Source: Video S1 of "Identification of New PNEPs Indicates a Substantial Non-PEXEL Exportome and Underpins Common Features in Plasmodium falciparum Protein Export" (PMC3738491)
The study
Blood-stage parasites live inside a vacuole in human red blood cells and send some of their proteins into the host cell. Many of these carry a known export motif (PEXEL/HT). The authors pick candidate proteins lacking it, tag each with GFP, and test where each one goes in the infected cell.

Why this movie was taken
It is part of the localisation of one candidate, PF14_0045, chosen for its transcription profile. Live 3D7 parasites express a truncated PF14_0045 with GFP at its C-terminus, from a plasmid under the crt promoter. Green is PF14_0045-GFP; grey is the transmitted-light (DIC) image, overlaid in one panel. It is an overview of one infected red blood cell, in single confocal z-sections (488 nm laser, 100× objective): 10 frames over 27 s, about 3 s apart, clock at top left. The black box only marks the area shown in another video. No scale bar is given.

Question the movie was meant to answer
Where in the infected red blood cell is the tagged protein, and does its distribution change over time?

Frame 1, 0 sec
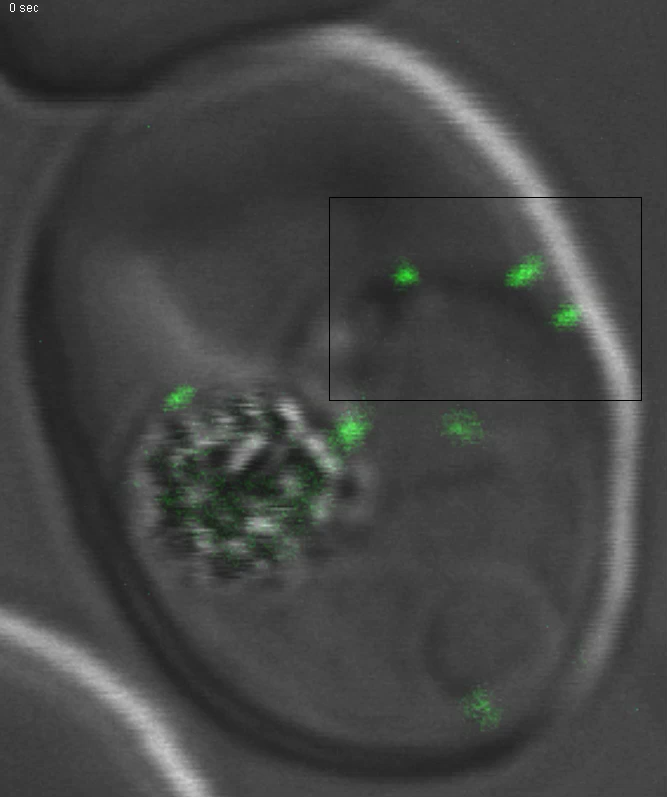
The system is a human red blood cell remodelled by the *P. falciparum* parasite inside it. A mature red cell has no secretory machinery of its own, so the parasite must supply the trafficking. In other work, exported proteins enter the parasite's secretory pathway, are unfolded and pass through a translocon in the vacuole membrane [PMC8896661], and reach the host cytosol, the red cell membrane or parasite-made structures such as Maurer's clefts. PEXEL/HT marks much of this cargo; the experiment asks where a truncated PF14_0045-GFP, which lacks that motif, goes, and whether it stays there.

The parasite has been digesting haemoglobin for some time, because the coarse, crystalline mass is almost certainly haemozoin in its food vacuole. The streaked crystals suggest they tumble during the scan. The parasite probably extends far beyond its pigment: an arc in DIC runs from above the pigment to the red cell membrane and encloses a more granular region with a round body. That would make it large and well grown.

PF14_0045-GFP is concentrated in seven discrete foci. Three lie along the outside of the arc, two of them at the red cell membrane, and suit export into membrane-bound or particulate structures. One sits above the pigment at the parasite's margin. The other three, beside the pigment, mid-cell and below the round body, overlie the enclosed region and could be inside, above or below the parasite. No even cytosolic signal shows, though the display may hide a faint one. The weak signal over the pigment could be GFP degraded in the food vacuole or autofluorescence.

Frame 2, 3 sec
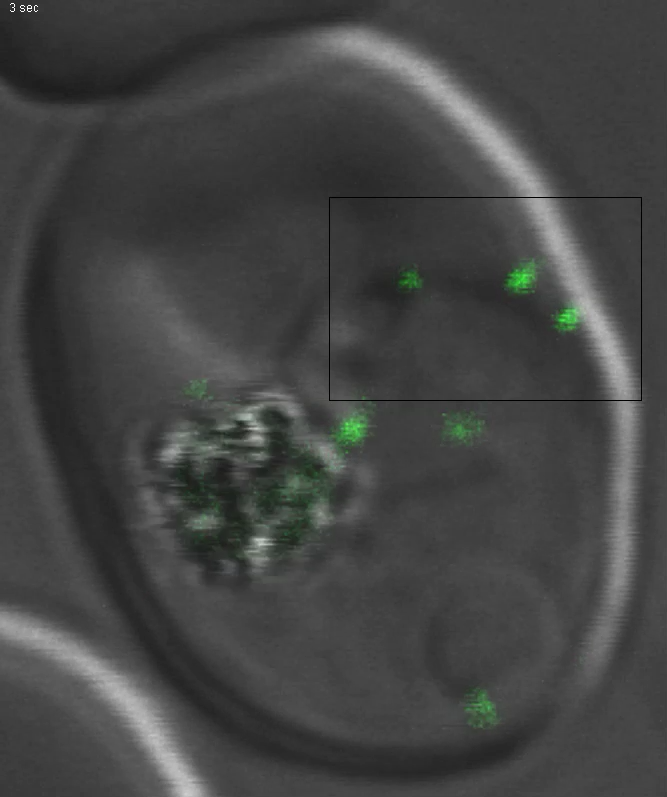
The PF14_0045-GFP foci hold their places while the parasite's haemozoin is thoroughly stirred. The crystals have rearranged within 3 s inside an almost unchanged boundary, which supports the earlier reading of tumbling in a fluid food vacuole. In other work such motion marks a living parasite.

Six of the seven foci shift by less than their own width, including the pair near the red cell membrane. The inner focus of the upper group also loses about half its signal while moving under 0.1 µm (assuming an 8 µm cell), so its carrier has probably tilted or bobbed in depth. A free vesicle about 100 nm across should wander micrometres in this time, even in concentrated haemoglobin, so the carriers outside the parasite are probably tethered or confined. In other work Maurer's clefts move by Brownian motion in young parasites and become stationary from about 22 hours after invasion [PMC13259744]. Two time points cannot settle that.

The exception is the focus above the pigment, which moves roughly 0.2 µm along the pigment's edge and dims. It has probably tilted or drifted partly out of the thin optical section; loss of GFP is less likely. The weak pigment signal stays within the crystal mass, so it still cannot be assigned to GFP.

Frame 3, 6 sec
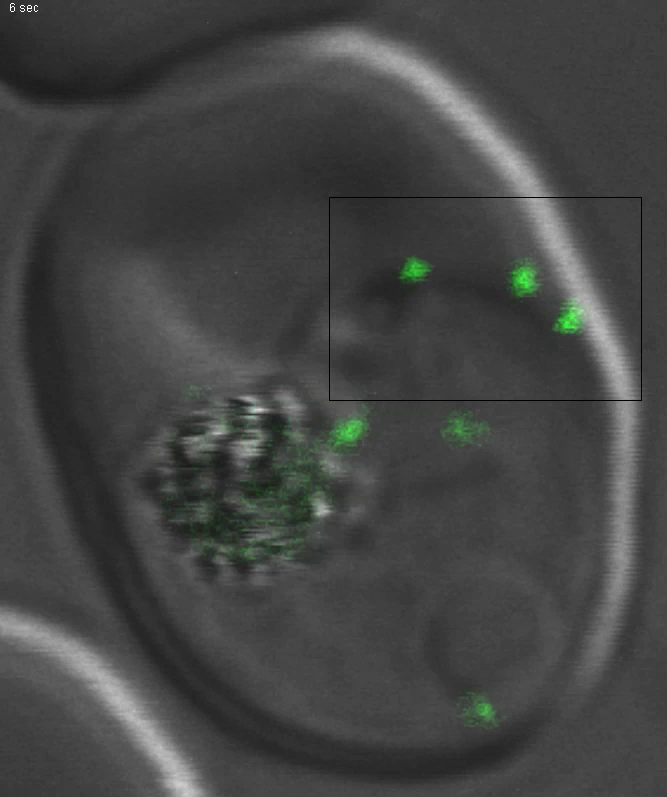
The PF14_0045-GFP carriers stay confined over a third time point, which strengthens the case for tethering or a local cage: a run of unchanged positions over 6 s is hard to get from free vesicles. The pair at the red cell membrane and the focus between it and the pigment barely move. The inner focus of the upper group shifts by about a third of its width and brightens, so it is held loosely, probably bobbing into the optical section.

The focus above the pigment is now almost gone, with no matching focus appearing nearby. Bleaching alone would not dim one carrier while another brightens, so movement out of the section remains the likeliest cause, though breakup cannot be excluded.

In the food vacuole, haemozoin has been stirred again, and the weak signal has spread from patches across the lower and right-hand pigment. It stays inside the crystal mass, fitting vacuolar contents or crystal-associated autofluorescence equally well.

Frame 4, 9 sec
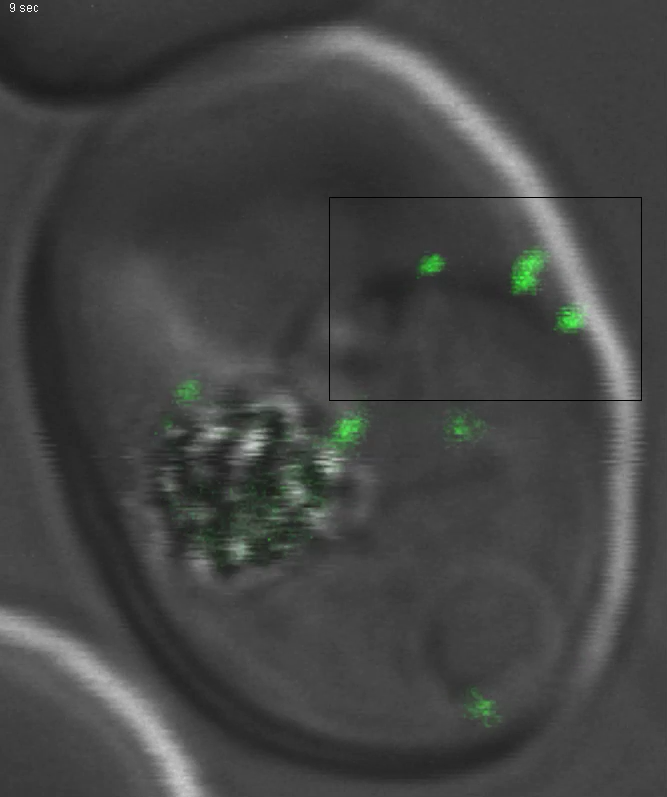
The PF14_0045-GFP focus above the haemozoin returns almost where it faded, which favours a carrier bobbing in and out of the thin optical section. That makes breakup or lasting loss of GFP unlikely, although the arrival of a different carrier cannot be excluded. A very faint second spot shows below it at the pigment's edge while the first is also present, so the parasite's margin probably holds another carrier mostly outside the section.

The carriers are not all held equally firmly. The inner focus of the upper group shifts about half its width toward the red cell membrane. If the host cell is about 8 µm long, that is only some 0.2 µm, so it fits jiggling on a loose tether better than free diffusion or directed transport. Of the pair near the membrane, the lower focus stays put, while its neighbour becomes longer and bent. It could be a flattened cisterna tilting, a carrier moving during the scan or a second carrier coming alongside; one frame cannot separate these.

Haemozoin keeps tumbling, and the weak signal still stays mostly within the crystal mass, so its source remains unresolved.

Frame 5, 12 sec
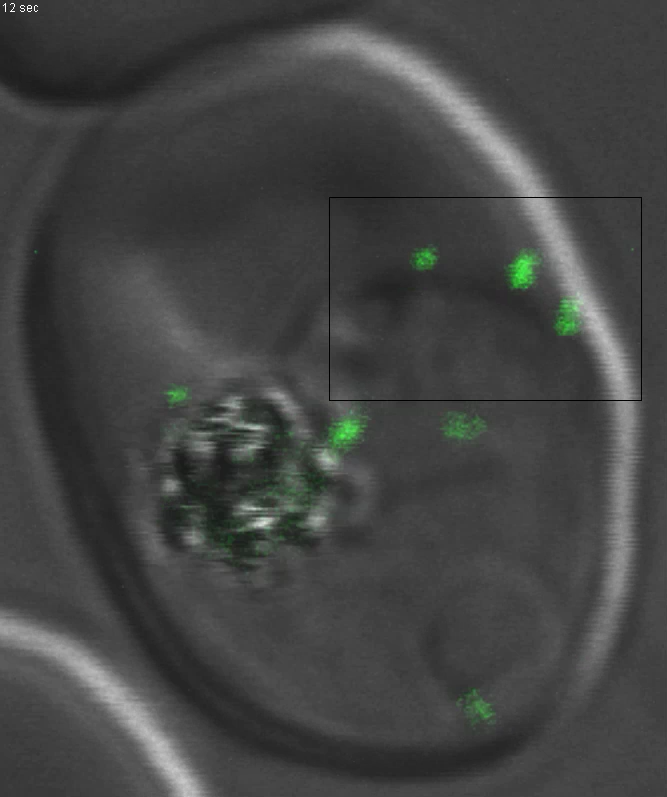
The PF14_0045-GFP carriers keep jiggling around fixed sites rather than travelling, as expected of loose tethers. The inner focus of the upper group shifts only about 0.1 µm (assuming an 8 µm cell), giving back part of its move toward the red cell membrane. Of the pair at that membrane, the upper carrier that had become long and bent shortens, while its lower neighbour now lengthens. Such opposite changes, without either leaving its site, favour flattened carriers tilting or carriers moving during the scan, although a second carrier could have come or gone beside either.

The focus above the haemozoin is smaller but still bright, and lies about 0.1 µm farther toward the nearby red cell membrane, back at the place it occupied at 0 s. After fading and returning, that favours a carrier held near one site. It is still the least steady of the seven. All seven remain, with no clear new focus and no visible diffuse host-cell signal, so the protein's distribution is stable over 12 s.

Haemozoin has been reshuffled again. The weak signal now lies mainly in its lower and right-hand parts, which still does not separate vacuolar GFP from autofluorescence.

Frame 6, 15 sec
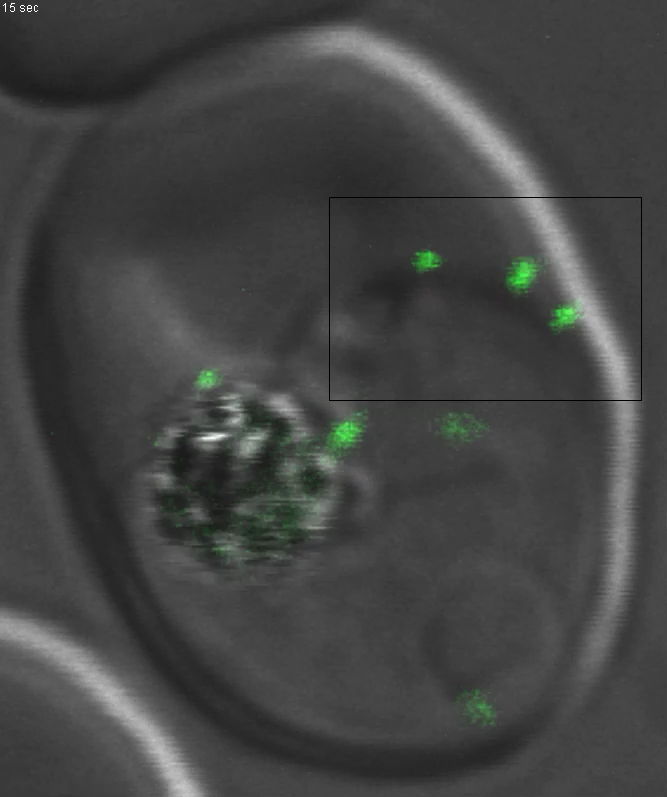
The least firmly held PF14_0045-GFP carrier now makes a clear step. The focus above the haemozoin moves slightly more than its own width along the pigment's upper edge, away from the nearby red cell membrane, and brightens. On the assumed 8 µm cell length this is roughly 0.35 µm, its largest step so far but still well short of a free small vesicle's expected wandering. A long tether or a confined path beside the parasite would explain it, possibly along the vacuole membrane, which is not resolved here. At 3 s spacing, a different carrier could also have replaced it.

The other six keep their sites. The focus nearest the red cell membrane becomes more compact and changes orientation without leaving, as a tethered, flattened cisterna might when it tilts, though motion during the scan could do the same.

Haemozoin is reshuffled again, while the weak signal remains in its lower part; its source is still open.

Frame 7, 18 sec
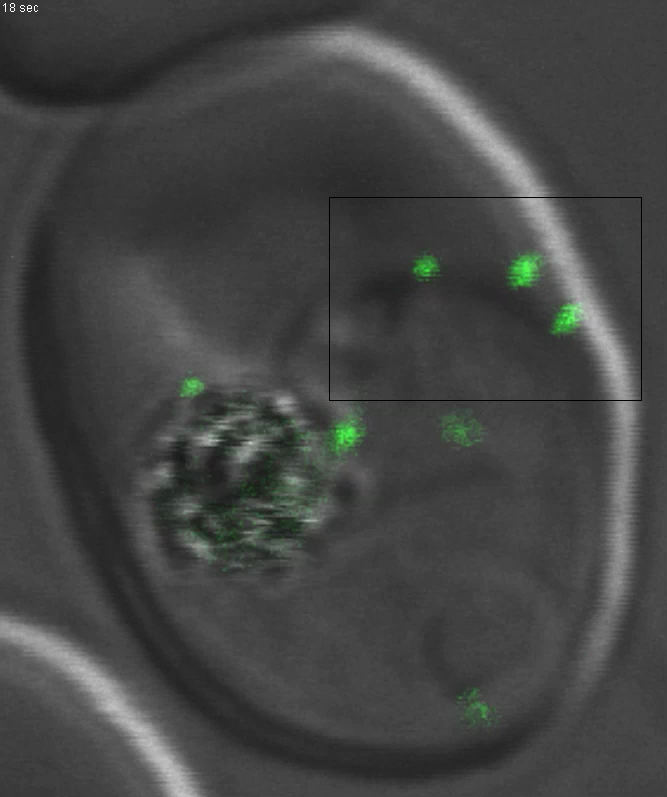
The least firmly held PF14_0045-GFP carrier now moves back. The focus above the haemozoin retraces about half of its last step, roughly 0.2 µm on the assumed cell length, toward the site it held earlier, at similar brightness and still close to the curve of the pigment's edge. A reversal within 3 s fits random motion within a confined zone or on a tether better than directed transport. Keeping to the curve, rather than straying into open host cytosol, modestly favours confinement near the parasite surface, although replacement by another carrier between frames remains possible.

The focus beside the pigment becomes less elongated without leaving its site, probably a carrier turning in place, though motion during the scan could also reshape it. The other five shift by less than half their width, so the overall distribution is stable at 18 s, still without visible diffuse host-cell signal.

As haemozoin tumbles, the weak signal extends from its lower part into the centre and top. It therefore redistributes within the pigment region, as either crystal-associated autofluorescence or GFP in the vacuole's contents could.

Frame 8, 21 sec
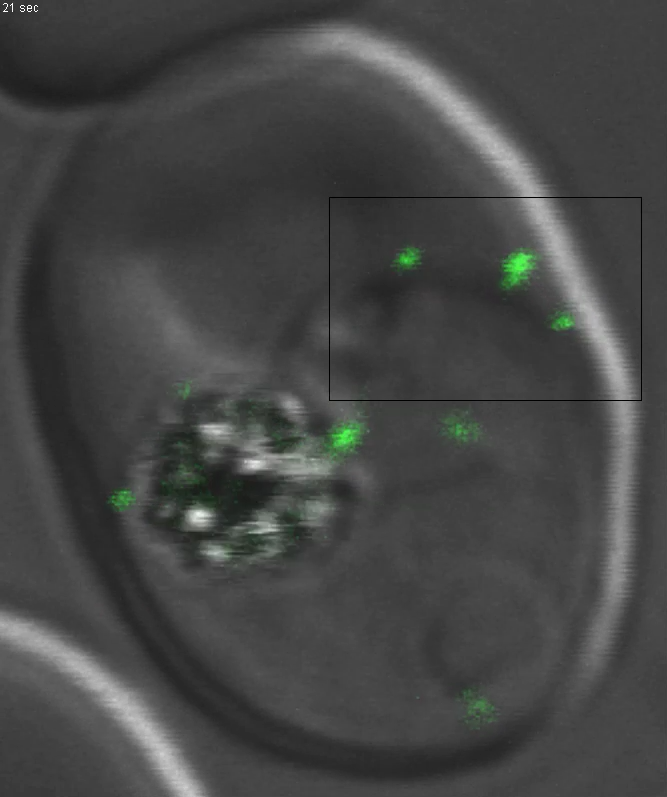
A PF14_0045-GFP carrier has probably entered the optical section on the parasite's far side: an eighth focus appears between the haemozoin and the nearby red cell membrane, just outside the bright rim around the pigment, where none was visible 3 s ago. That place suits the narrow strip of host cytosol there. New protein synthesis and export could hardly build a focus so fast. The seven counted earlier were therefore those in this section, not necessarily the cell's full set.

The loosely held focus above the pigment remains as a faint remnant, slightly farther back toward its starting site, so the newcomer is probably a separate carrier. One carrier caught twice during the scan cannot be excluded, but would need about 1.4 µm of rapid travel on the assumed cell length.

The inner focus of the upper group moves about 0.2 µm away from the red cell membrane, while the lower focus at the membrane shrinks without leaving, probably by tilting or shifting in depth. The others hold their sites.

Haemozoin changes more than before, gathering into fewer, brighter masses around a dark centre. The round body and cell outline look unchanged, so a general shift of focus is unlikely to explain either this or the eighth focus; crystals turning or clumping would. The weak signal now includes the pigment's left side, with its source still unresolved.

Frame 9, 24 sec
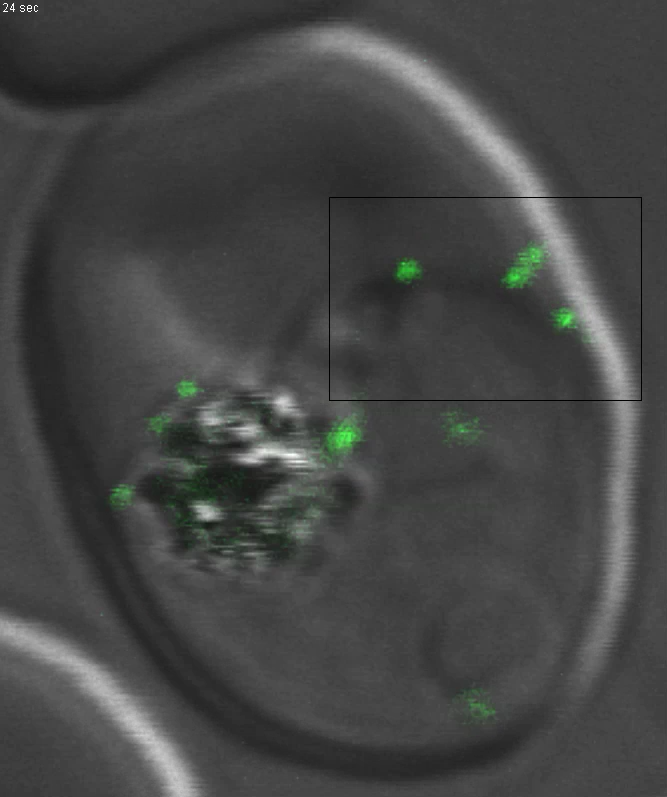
Two PF14_0045-GFP carriers near the parasite prove to be distinct: the focus above the haemozoin brightens again at almost the same place while the one that appeared at 21 s stays beside the nearby red cell membrane. That makes the earlier alternative, one carrier caught twice, very unlikely. A ninth, fainter focus now lies between them at the pigment's edge. It is probably another carrier moving into the section, because a very faint spot showed close to this place at 9 s alongside the upper focus. Splitting is less likely, since the upper neighbour brightens and the other weakens only modestly.

Near the opposite membrane, the upper carrier of the pair stretches into a two-lobed shape, more strongly than at 9 s. Recurrence in place fits a tilting, flattened cisterna or two abutting carriers. Its lower neighbour brightens again, so its shrinkage was temporary, and a trace of signal shows on its membrane side. The inner focus of that group moves about 0.1 µm toward the parasite's edge.

Haemozoin tumbles on, its weak signal now mainly in the centre and left; its source remains unresolved.

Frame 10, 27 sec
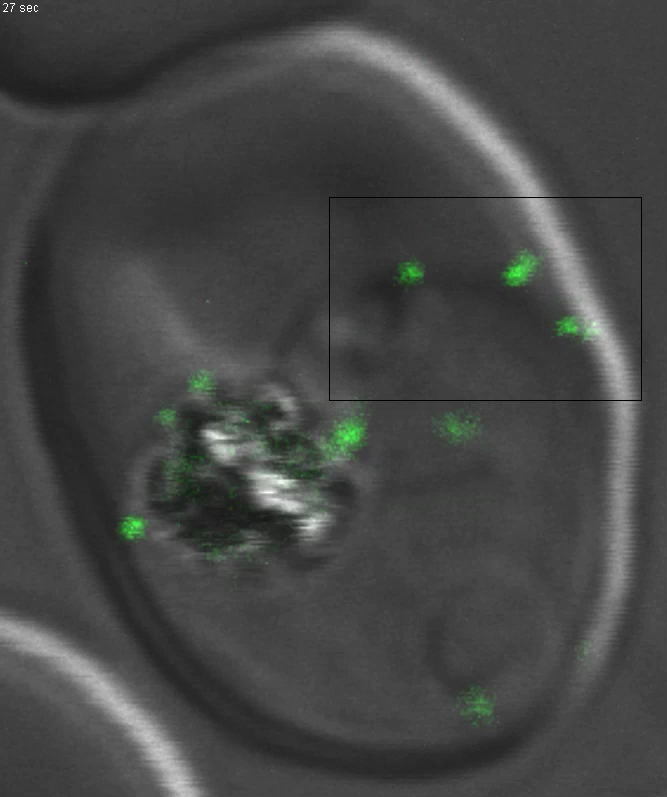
The PF14_0045-GFP carriers around the parasite's pigment stay mobile but local, while those farther out largely keep their sites. The focus on the parasite's far side brightens and moves about its own width along the nearby red cell membrane, roughly 0.35 µm on the assumed cell length. The two above the pigment shift less and the opposite way, so drift of the whole parasite cannot explain all three. The upper one heads again toward the place it reached at 15 s, after having come back from it. This repeated to-and-fro favours random motion in a confined zone over directed transport.

At the opposite membrane, the two-lobed carrier is compact again, as after 9 s. Its lower neighbour's trace at 24 s has become a faint second spot against the membrane, probably an abutting carrier or a tilted cisterna; delivery to the membrane is not shown.

Haemozoin tumbles on, its weak signal now mostly in the upper part and still unassigned. Over 27 s, the protein remains in discrete, mostly confined foci without visible diffuse host-cell signal. That fits Maurer's clefts or other tethered carriers for the foci outside the parasite, but distinguishing them needs a second marker.

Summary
A red cell cannot make or traffic proteins, so the parasite must sort PF14_0045-GFP and send it out itself. Here the tagged protein is packed into discrete carriers while the parasite's haemozoin tumbles, as expected of a living parasite's food vacuole. Seven foci are visible at 0 s. Six stay confined for 27 s: the inner upper focus, for example, wanders about 0.3 µm (assuming an 8 µm cell) yet ends close to its start. Tethering probably explains this. The focus above the pigment nearly disappears at 6 s, returns at 9 s, is back at its first site at 12 s, steps about 0.35 µm along the pigment's edge at 15 s, returns by 21 s and moves out again by 27 s. An eighth focus appears between pigment and red cell membrane at 21 s and a ninth at 24 s, near a faint spot seen at 9 s; both probably entered the thin section. By 27 s the eighth has moved roughly 0.35 µm, and a faint second spot adjoins the lower membrane focus.

The parasite extends well beyond its pigment: its probable edge in DIC encloses much of the cell, so distance from pigment does not prove a host location.

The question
The movie answers partly. PF14_0045-GFP lies in separate foci throughout, with no visible diffuse host-cell signal, although the display removes faint background. The three upper foci outside the DIC arc (0–27 s), two of them at the red cell membrane, and the one against the opposite membrane (21–27 s), are the best evidence for export. The foci beside the pigment, mid-cell and below the round body overlie the parasite and could lie inside, above or below it.

The overall pattern is stable, but individual foci change: compare 0, 6, 15, 21 and 27 s. Most jiggle locally, while those around the pigment move more. The faster companion recording of the boxed region (about 0.18 s per frame) supports confinement: the brightest focus there stays within roughly 0.1 µm of its site, and another fades within about a second, as a carrier leaving the section would. Neither movie identifies the structures or shows protein passing between them, and this one cannot follow fast motion between 3 s frames or out of the section.

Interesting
1. Carriers around the pigment's outer side move to and fro more than most others. They may slide along the parasite surface, while the rest are tethered. I am moderately sure of the difference, less of its cause. In other work clefts become stationary from about 22 hours, and more infected cells contain moving clefts without the tether protein MAHRP2 [PMC13259744]. Fast volumetric imaging with a vacuole-membrane marker, then loss of the tethers, would test this.

2. An arc in DIC runs close under the upper foci, and a round body keeps one focus at its lower margin throughout. The arc is probably the parasite's edge: texture differs across it, and the study's PF13_0191-GFP movie shows a labelled rim around a similarly large parasite. The round body could be a parasite compartment or a host-cell cavity; confidence in its identity is low, and overlap in depth could produce the association. Membrane dyes, a Maurer's cleft marker and correlative electron microscopy would help.

3. Weak signal redistributes within the tumbling haemozoin. It could be tagged protein or GFP fragments reaching the food vacuole, or autofluorescence. The PF13_0191-GFP parasite also shows weak signal over its pigment, so it is not peculiar to PF14_0045; in other work, moving spots of PfCRT-GFP in the food vacuole were suspected to be degraded fusion protein [PMC3374814]. I am confident of the redistribution, but not of its source. Untagged parasites imaged identically, spectral imaging and a blot for free GFP would separate these.

